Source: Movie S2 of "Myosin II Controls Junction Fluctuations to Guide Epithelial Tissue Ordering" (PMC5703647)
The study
The authors film the notum, the epithelium of the back of the thorax, in living Drosophila pupae. They ask how cell-cell junctions change over time in a tissue that keeps about the same size and shape, and what non-muscle Myosin II does there.

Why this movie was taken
It is part of the basic description of unperturbed tissue, a close view of one small group of cells outside the midline, cut from a larger field (Movie S1). Control genotype: DE-cadherin-GFP; pnr-GAL4/+, with no RNAi or overexpression transgene. DE-cadherin-GFP, at endogenous levels, marks the apical adherens junctions and is shown in white. Single panel, confocal, 1 µm slices spanning 5 µm. One frame every 30 s; the printed clock is hours:minutes:seconds after puparium formation, 12:00:00 to 13:29:30, before cell divisions begin. Yellow arrows, added by the authors, mark the site to follow. Scale bar 10 µm according to the legend; cell areas given in the paper suggest it could be nearer 5 µm, so this is unsure.

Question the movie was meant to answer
How do the junctions and contacts between these neighbouring cells behave over 90 min?

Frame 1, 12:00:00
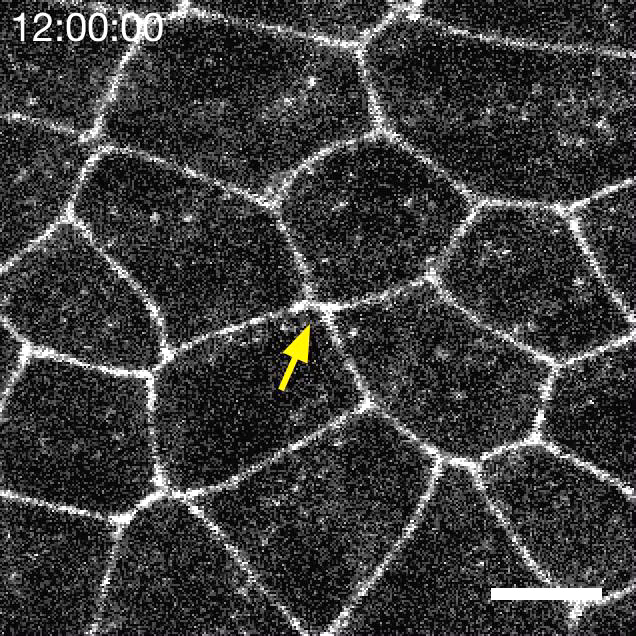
The notum epithelium is a sheet of polarised cells held together near their apical surface by a belt of adherens junctions. In that belt, DE-cadherin on one cell binds DE-cadherin on its neighbour, and catenins link it to cortical actin. Myosin II pulls on this actin. From other epithelia, the length of a junction is known to reflect a balance between this contractile tension, adhesion, and the pull of surrounding cells, and a junction that shrinks to a point can let four cells exchange neighbours (a T1 transition). The movie asks how stable such contacts are in unperturbed tissue, before divisions begin to rearrange it.

At 12 h the sheet is intact: DE-cadherin outlines every cell continuously, and most cells meet three at a vertex. Cells differ in size and junctions in length, and several junctions are curved, so tension and pressure are probably not uniform. Faint puncta inside the outlines may be DE-cadherin in vesicles, though noise limits that reading.

At the arrow, four cells nearly meet. The upper and lower-left cells share only a very short, DE-cadherin-rich junction, which keeps the upper-left and lower-right cells apart. This arrangement is close to a four-way vertex, but one frame cannot show whether the contact is shrinking, growing or holding.

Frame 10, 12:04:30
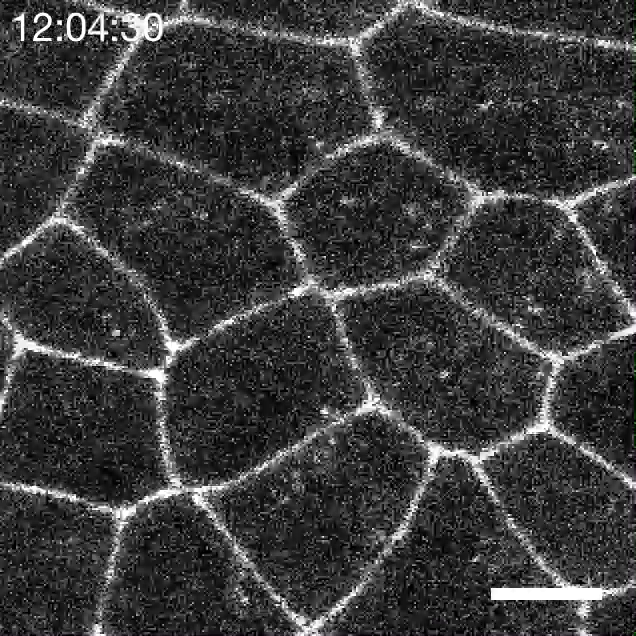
The four cells keep the same neighbours: the upper and lower-left cells hold their short junction, at nearly the same length after 4.5 min, so there is no T1 transition. Small variations along the way are within what blur at the vertices could produce.

The contact is stable in topology but not in place. It drifts gradually toward the upper cell, by roughly a micron or two given the uncertain scale. The junction between the upper-left and upper cells shortens by about a fifth, while the one between the lower-left and lower-right cells lengthens by about a tenth. Length is thus shifted between aligned junctions as the two vertices move together. This probably reflects a small, changing imbalance of actomyosin pull and cell pressure, but Myosin II is not labelled here.

DE-cadherin still outlines every cell without gaps, so adhesion appears to remodel without breaking. Puncta vary with focus, so they say little about cadherin trafficking.

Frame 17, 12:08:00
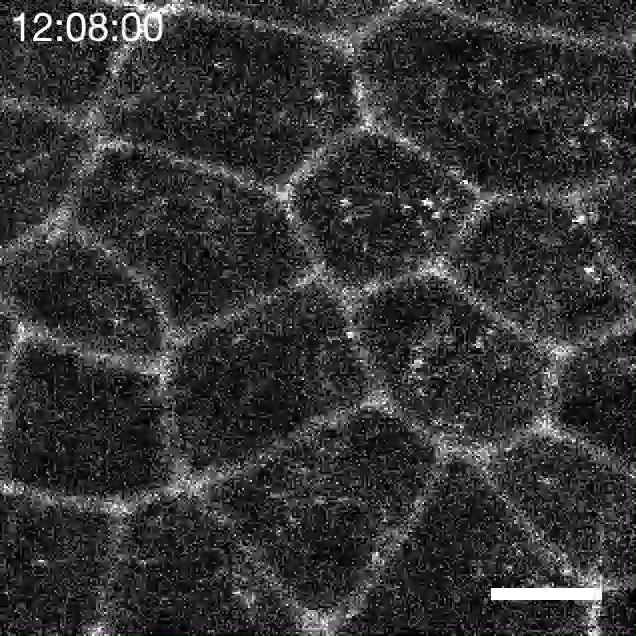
The short junction between the upper and lower-left cells is lengthening, which moves these four cells away from a four-way vertex and keeps the upper-left and lower-right cells apart. It grows by roughly a third over 3.5 min. Blur makes the exact figure unsure, but the gain also appears at moments of sharp focus. The two aligned junctions at its ends roughly hold their lengths. Probably actomyosin tension along the short contact has eased, or neighbouring junctions are pulling its ends apart; without Myosin II labelled, these cannot be separated.

A second short contact goes the other way. The lower-left cell's border with the cell left of the lower cell shrinks, perhaps by half, bringing the four-sided and lower cells close to touching. Junctions in one patch therefore change in opposite directions at the same time.

All contacts still keep their partners. The outlines look broad and dim because focus shifts, recovering and blurring again within a minute or so, so DE-cadherin is not being lost. The clearer puncta could be endocytic vesicles, but focus also affects their visibility.

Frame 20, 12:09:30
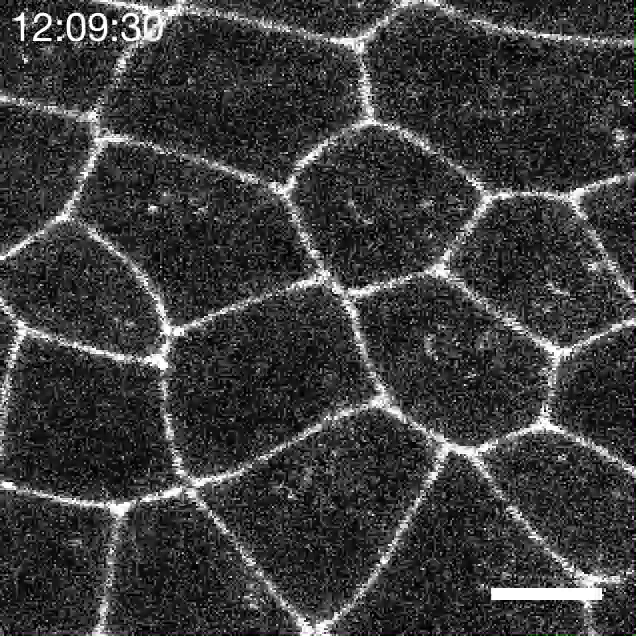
The short junction between the upper and lower-left cells stops lengthening and probably shortens slightly, so the move away from a four-way vertex does not continue. It loses perhaps a quarter of its length by 12:09:00 and then holds. Blurred vertices at the start could exaggerate this loss, and also the size of the earlier gain. The two aligned junctions at its ends change by less than a tenth. A fluctuating balance of actomyosin pull along these contacts would probably explain reversals within a minute or two. These four cells keep their neighbours.

At the lower-left cell's far corner, the other short contact closes instead. By about 12:09:30 the lower-left cell and the cell left of the lower cell meet the four-sided and lower cells at nearly one point, the middle step of a T1 transition. Whether it will cross or reopen is not yet clear.

As focus returns, DE-cadherin again forms thin, continuous belts everywhere, confirming that adhesion was not lost. Many of the bright puncta in the upper cell fade at the same time, which suggests vesicles lying out of the junctional plane, though vesicle movement is also possible.

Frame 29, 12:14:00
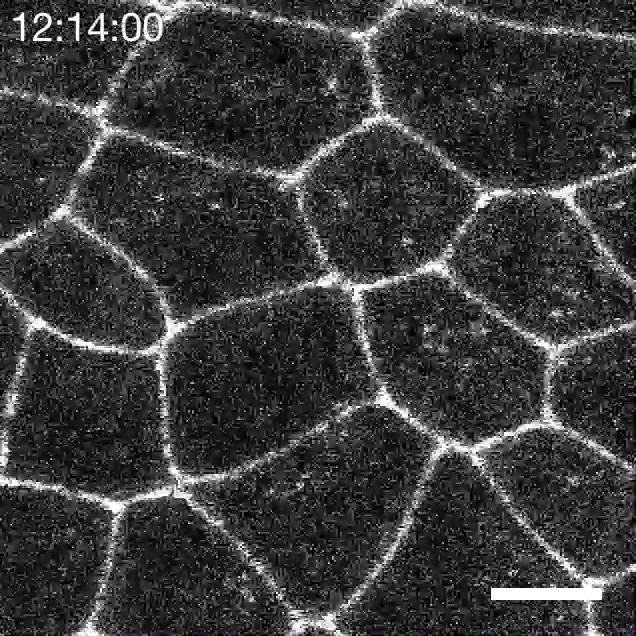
One group of cells exchanges neighbours here while another does not. At the lower-left cell's far corner, the point reached at 12:09:30 opens the other way: by about 12:13:00 a very short DE-cadherin contact joins the four-sided and lower cells, separating the lower-left cell from the cell left of the lower cell. By 12:14:00 its two vertices are distinct in sharp focus. This small T1 transition took about five minutes.

The short contact between the upper and lower-left cells contracts but keeps its partners. Its ends are hard to separate around 12:12:30 to 12:13:00, then distinct again by 12:14:00, a little closer than at 12:09:30. The aligned junction between the upper-left and upper cells gains about a sixth, supporting exchange of length between junctions.

The contact joining the lower-left cell to the small cell at its left loses perhaps a quarter of its length and tilts, and the small cell's lower border bows into the four-sided cell. Fluctuating actomyosin tension or pressure differences could cause this; neither is measured here. DE-cadherin belts stay continuous, so cells reshape while remaining attached.

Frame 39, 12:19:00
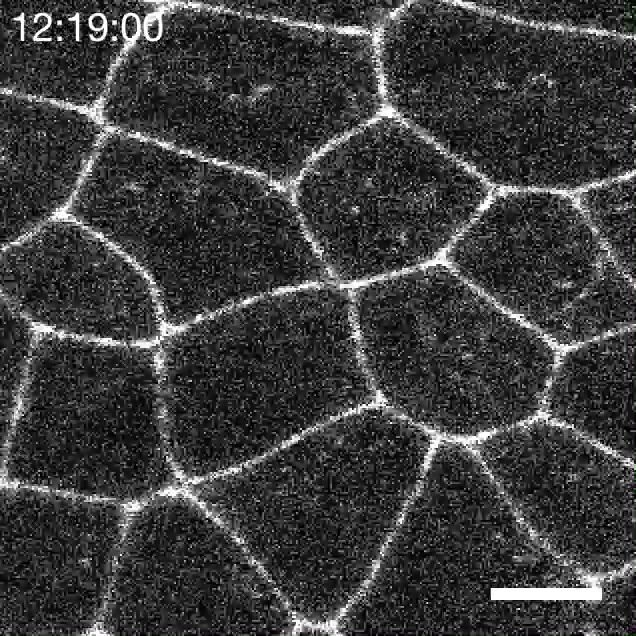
The four cells stay poised beside a four-way vertex without crossing it. The upper and lower-left cells lengthen their contact slightly until about 12:16:30, then lose roughly a third or more of it, ending clearly shorter than at 12:14:00 but still joined. Closeness to a point therefore does not commit this junction to a T1 transition.

The contact newly gained between the four-sided and lower cells follows a similar course: it lengthens until about 12:16:30, then shrinks almost back to a point by 12:19:00. That exchange therefore remains reversible.

Meanwhile, the surrounding borders relax. The lower-left cell's border with the cell beneath it straightens gradually, and the small left cell's lower border, bowed outward five minutes ago, flattens again, so that deformation was also transient. Shifting line tension or pressure differences probably cause this, but curvature alone cannot separate them.

Not all short contacts are shrinking: the one beneath the lower-right cell gains perhaps a fifth, as the adjoining border with the lower cell shortens slightly. The DE-cadherin belts remain continuous.

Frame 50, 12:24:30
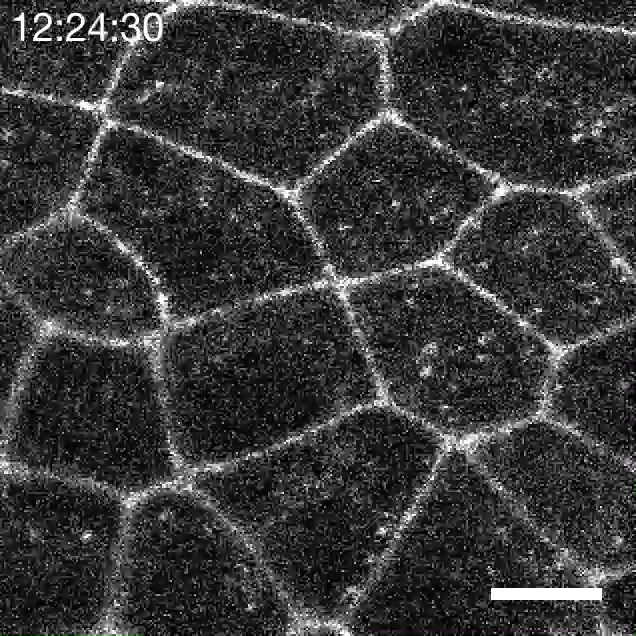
The short contact between the upper and lower-left cells contracts to the limit of resolution, so the four cells now effectively share one vertex. The converging DE-cadherin belts look almost like an X at 12:23:30, when focus is sharp. No contact between the upper-left and lower-right cells is resolved, so a T1 transition cannot be claimed; this could still be a reversible pause, as around 12:13.

The short contact beneath the lower-right cell reverses its earlier gain, losing roughly a third to a half of its length by 12:22:30 and nearly closing by 12:24:30. The adjoining border with the lower cell lengthens by roughly a tenth, again suggesting exchange of length across a shared vertex. The four-sided and lower cells also stay close to a four-way vertex with their neighbours, without resolving either way. The upper cell's border with the large cell above loses its outward bow, probably because tension rose or the pressure difference fell.

DE-cadherin puncta become clearer in the lower-right cell, even while its belt is sharp; these are probably vesicles, though their origin is unknown. Softer outlines at the end reflect focus, not cadherin loss.

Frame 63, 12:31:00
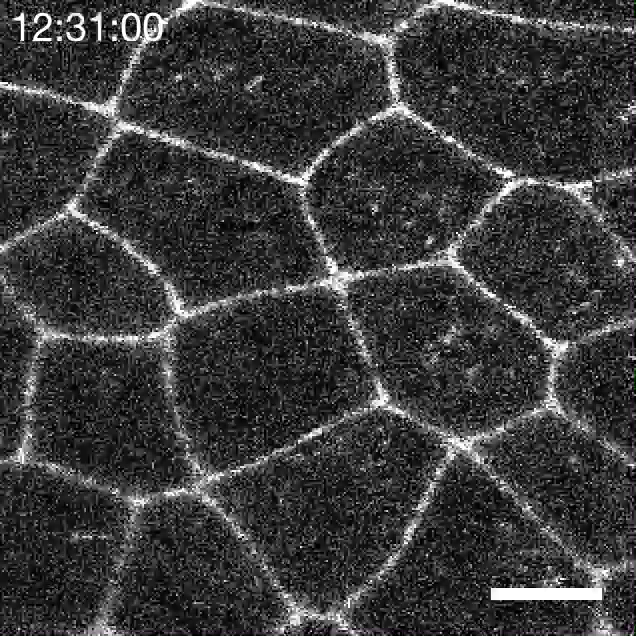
The contraction toward a neighbour exchange has stalled: the four cells keep meeting at what is effectively one shared vertex for over six minutes, much longer than the pause around 12:13. The DE-cadherin belts cross as a near X in the sharp view at 12:28:00 and still converge on one compact bright node at 12:31:00. The upper-left and lower-right cells show no resolvable new contact, so either pair could still separate. The node's brightness probably comes partly from several belts crowding together.

The borders around this vertex keep remodelling. The junction between the upper-left and upper cells gains roughly a tenth, mainly because its far end shifts, and the upper cell's border with the large cell above regains its outward bow, so that flattening was transient. The lower cell's right border also bows outward, consistent with changing tension or pressure. The contact beneath the lower-right cell stays almost closed, so this patch now holds two near-four-way vertices while DE-cadherin remains continuous.

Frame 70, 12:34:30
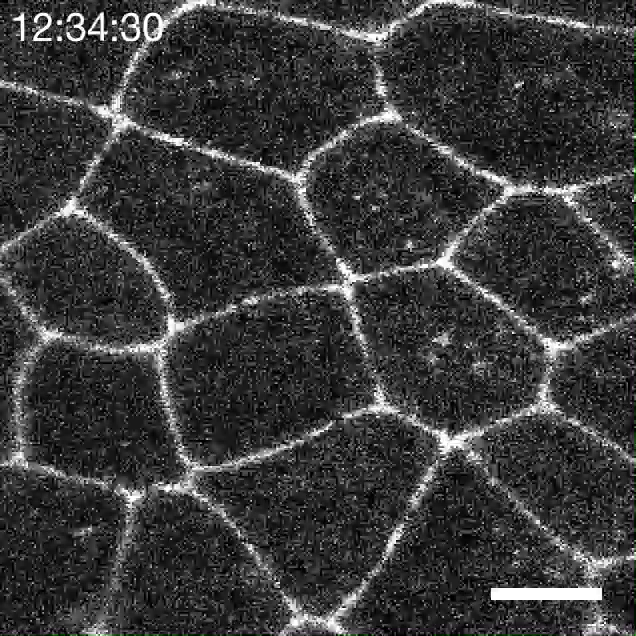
The stalled four-way vertex slides without resolving. Its DE-cadherin belts still converge on one compact node, now for some ten minutes, and neither pair of facing cells shows a clearly resolved contact, so there is still no T1 transition. Gradually, the border between the upper and lower-right cells shortens by a little over a tenth, while those between the upper-left cell and both the upper and lower-left cells lengthen by about a tenth. A near-closed junction therefore does not lock its surroundings: the vertex moves as one unit, probably following a changing balance of actomyosin pull along its arms.

The other exchange becomes firmer. The contact between the four-sided and lower cells lengthens by about half, and its two vertices are clearly apart at 12:34:30, so the lower-left cell stays separated from the cell left of the lower cell.

Borders farther away change curvature. The lower-left cell's border with the cell beneath it, straight before, now bows into that lower cell. The small left cell bulges into the four-sided cell, whose outer border also rounds, while the lower cell's right border straightens. Such returning shapes fit fluctuating tension or pressure. The contact beneath the lower-right cell stays nearly closed.

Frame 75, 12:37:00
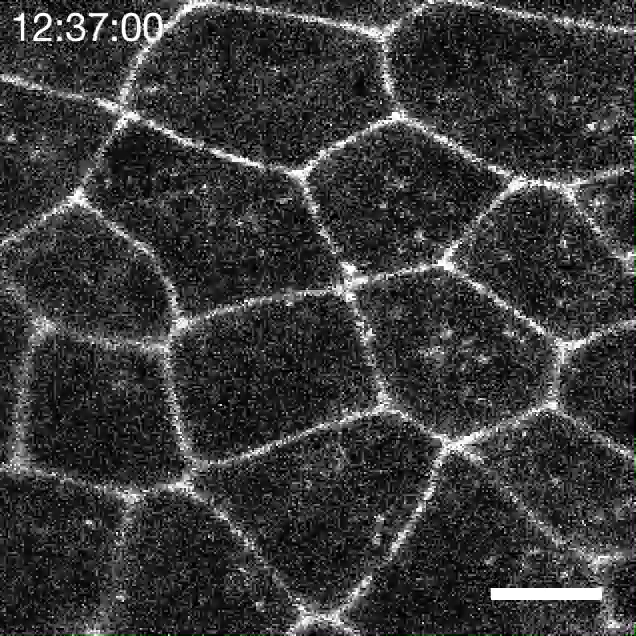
The stalled four-way vertex persists, now more than twelve minutes after the contact contracted, and neither pair of facing cells separates. The node looks slightly drawn out along the border between the upper-left and upper cells by 12:36:30 to 12:37:00, but this is close to the resolution limit and does not show which contact, if either, will grow. Opposing actomyosin pulls along the arms may be nearly balanced, though Myosin II is not visible.

Curvature again changes faster than connectivity. The upper cell's border with the large cell above stays bowed until 12:35:30, then straightens. The small left cell's lower border also flattens, while the lower cell's right border bows outward again. These recurrent reversals support fluctuating tension or pressure differences over steady reshaping.

The contact beneath the lower-right cell remains nearly closed. Puncta in that cell shift and regroup, suggesting mobile DE-cadherin vesicles, although focus also changes.

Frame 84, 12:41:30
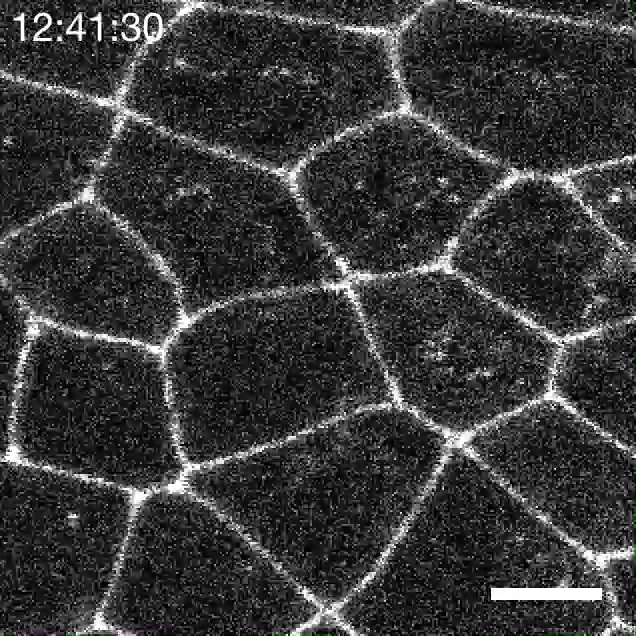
The stalled vertex still does not resolve: the four cells have met there for about seventeen minutes. In the sharp view at 12:40:00 the DE-cadherin belts cross as an X, and neither facing pair has a resolved contact. The node's slight elongation persists with little development, so it does not yet settle which pair will separate.

Elsewhere, short contacts move in both directions. The one between the lower-left and small left cells grows by roughly a third to a half, reversing its earlier loss, while the lower cell's short far border collapses into another near-four-way vertex. At the upper-left cell's far corner, the short contact between the large cell above and the leftmost cell also closes almost to a point by 12:41:30. The lower-left cell broadens as its vertex with the lower-right and lower cells shifts toward the lower-right cell: its border with the lower cell gains about a tenth, while the border between those two loses up to a tenth.

The upper cell's border with the large cell above regains its bow, and its border with the right-hand neighbour now curves into it, probably through local tension or pressure changes. The contact beneath the lower-right cell stays nearly closed.

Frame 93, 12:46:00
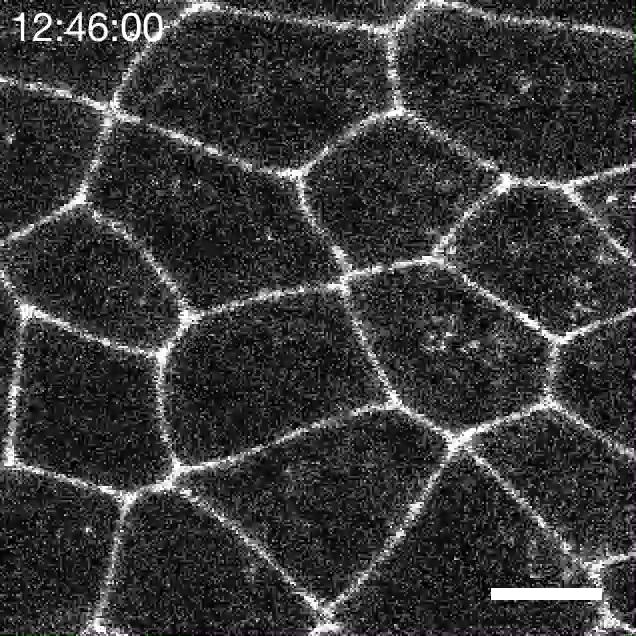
The stalled vertex now leans slightly toward a neighbour exchange, though it remains unresolved. The four DE-cadherin belts no longer cross quite at one point: by 12:46:00 they seem to join in two pairs, slightly separated in the direction that would bring the upper-left and lower-right cells into contact. The gap is only about one belt width, so blur could mimic it.

The upper cell's border with its right-hand neighbour straightens gradually, undoing its recent curve, while that neighbour's short top contact lengthens by about a third, mostly after 12:44. Tension along this border has probably risen, or the pressure difference fallen. The contact between the lower-left and small left cells also keeps growing, perhaps by a quarter.

At the lower cell's far tip, the belts that crossed as an X now meet at two stacked points. The flanking cells may have gained a contact there, completing a small T1, but the field edge hides the surroundings.

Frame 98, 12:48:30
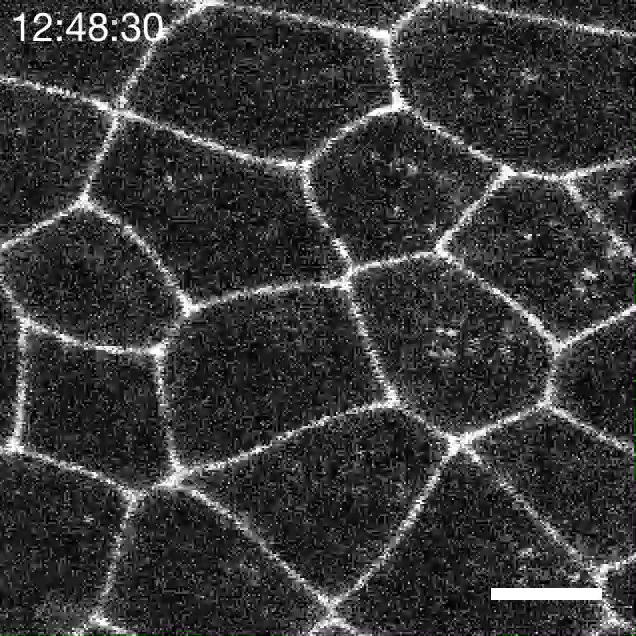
The central vertex opens further toward a neighbour exchange. The gap between the two pairs of joined DE-cadherin belts widens by about half or more by 12:48:30, to clearly over one belt width, and in sharp focus two three-way vertices can be told apart. The upper-left and lower-right cells therefore probably already share a very short contact, some 24 min after the old one closed.

The four-sided cell at the left is contracting on one side. Its outer border shortens by about a sixth, drawing both of its ends together. From about 12:47:00, the small left cell bulges into it across their shared border, much as it did around 12:14 and 12:34, while its border with the lower-left cell straightens. Actomyosin contraction in the outer border or across the four-sided cell's apex could cause this, as could higher pressure in the small cell; neither is measured. The repetition fits fluctuation better than a one-way shape change.

The paired meeting points at the lower cell's far tip and the nearly closed contact beneath the lower-right cell also persist, and adhesion remains continuous.

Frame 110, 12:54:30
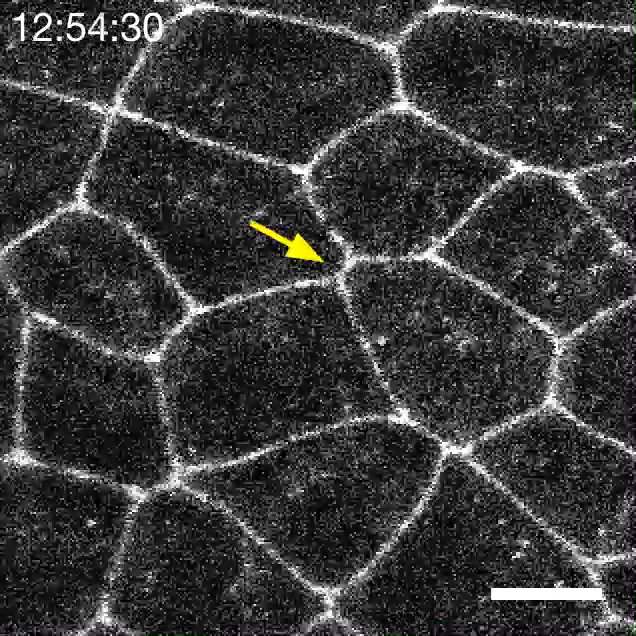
The stalled vertex has clearly resolved: the four cells have exchanged neighbours in a T1 transition. The tentative contact holds its small length until about 12:52:30, then lengthens by roughly half, so that by 12:53:30 a distinct DE-cadherin junction joins the upper-left and lower-right cells, across the direction of the old one. The upper and lower-left cells no longer touch. The upper-left cell's borders with both shorten by roughly a tenth, as expected if its corner is pulled out to meet the lower-right cell. The switch took nearly half an hour after the old contact closed, so opening is probably a separate, slow step. It may need less tension on the new junction or stronger pull from its ends; neither is measured, and the exchange could still reverse.

The lower-left and lower-right cells' shared border lengthens by about a sixth as its lower vertex slides toward the lower cell, and the lower-right cell's border with that cell loses about a fifth.

At the lower cell's far tip, the contact between the flanking cells also lengthens, strengthening the case for a further T1. By contrast, the contact beneath the lower-right cell starts to reopen between its original partners, so closure does not guarantee exchange. The four-sided cell's outer border re-extends, and the small left cell's bulge flattens, so that contraction was transient.

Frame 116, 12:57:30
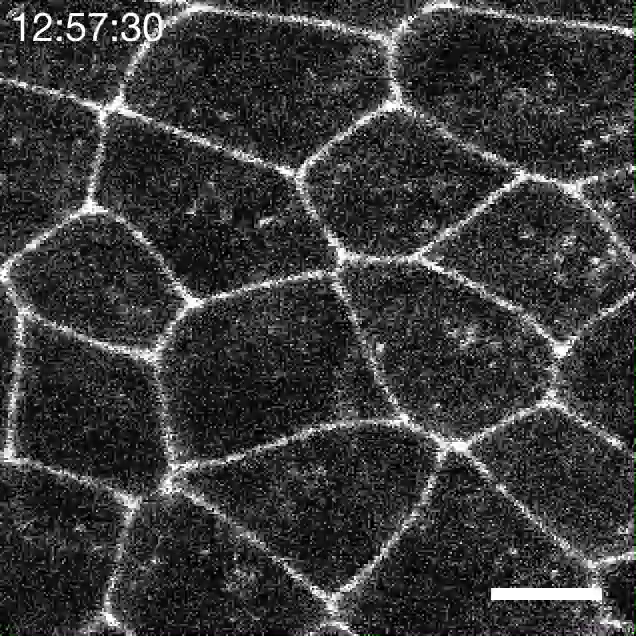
The neighbour exchange holds, but the new contact does not grow. The upper-left and lower-right cells stay joined by their short DE-cadherin junction, which keeps its length until 12:55:30, then loses perhaps a quarter and levels off. The change is near the blur limit, yet the contact remains resolved. The border between the lower-left and lower-right cells lengthens by under a tenth, consistent with their shared vertex moving. Tension has probably shifted back onto the new junction, or the pull on its ends has eased. Without Myosin II labelling these cannot be separated, and a return to the old neighbours remains possible.

The upper-left cell's far corner makes a small exchange of its own. After meeting near one point since about 12:41, the cells there are now joined differently: by 12:57:30 the upper-left cell touches the cell above the leftmost one across a very short contact, which separates the large cell above from the leftmost cell.

Length also passes between borders around the small left cell. Its vertex with the upper-left cell slides gradually inward, so its border with that cell loses about a tenth while its outer upper border gains roughly a sixth. Adhesion stays continuous, and the exchange at the lower cell's far tip also persists.

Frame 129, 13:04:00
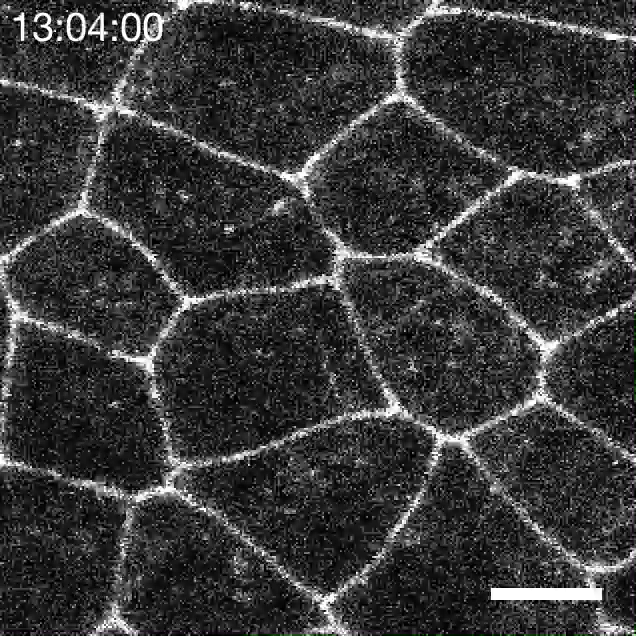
The neighbour exchange consolidates: the new contact between the upper-left and lower-right cells regrows after its brief shortening, so a return to the old neighbours now looks less likely. Its DE-cadherin junction lengthens by half or more until about 13:02:30, then slips back slightly. Its two vertices are distinct in sharp focus at 13:04:00. Growth in bursts suggests a shifting balance between tension on the junction and pull from its ends. The small exchange at the upper-left cell's far corner also persists, with no clear further growth by 13:04:00.

The lower-left and lower-right cells' shared border loses over a tenth of its length as its lower vertex slides upward. The lower-right cell's adjoining border with the lower cell gains about a fifth, again exchanging length across a vertex. The lower-left cell's bowed lower border also straightens.

The lower-right cell's border with its right-hand neighbour bows outward, straightens by 13:02:00 and bows again, consistent with fluctuating tension or pressure. Its reopened contact beneath stays short, with the original partners, and adhesion remains continuous.

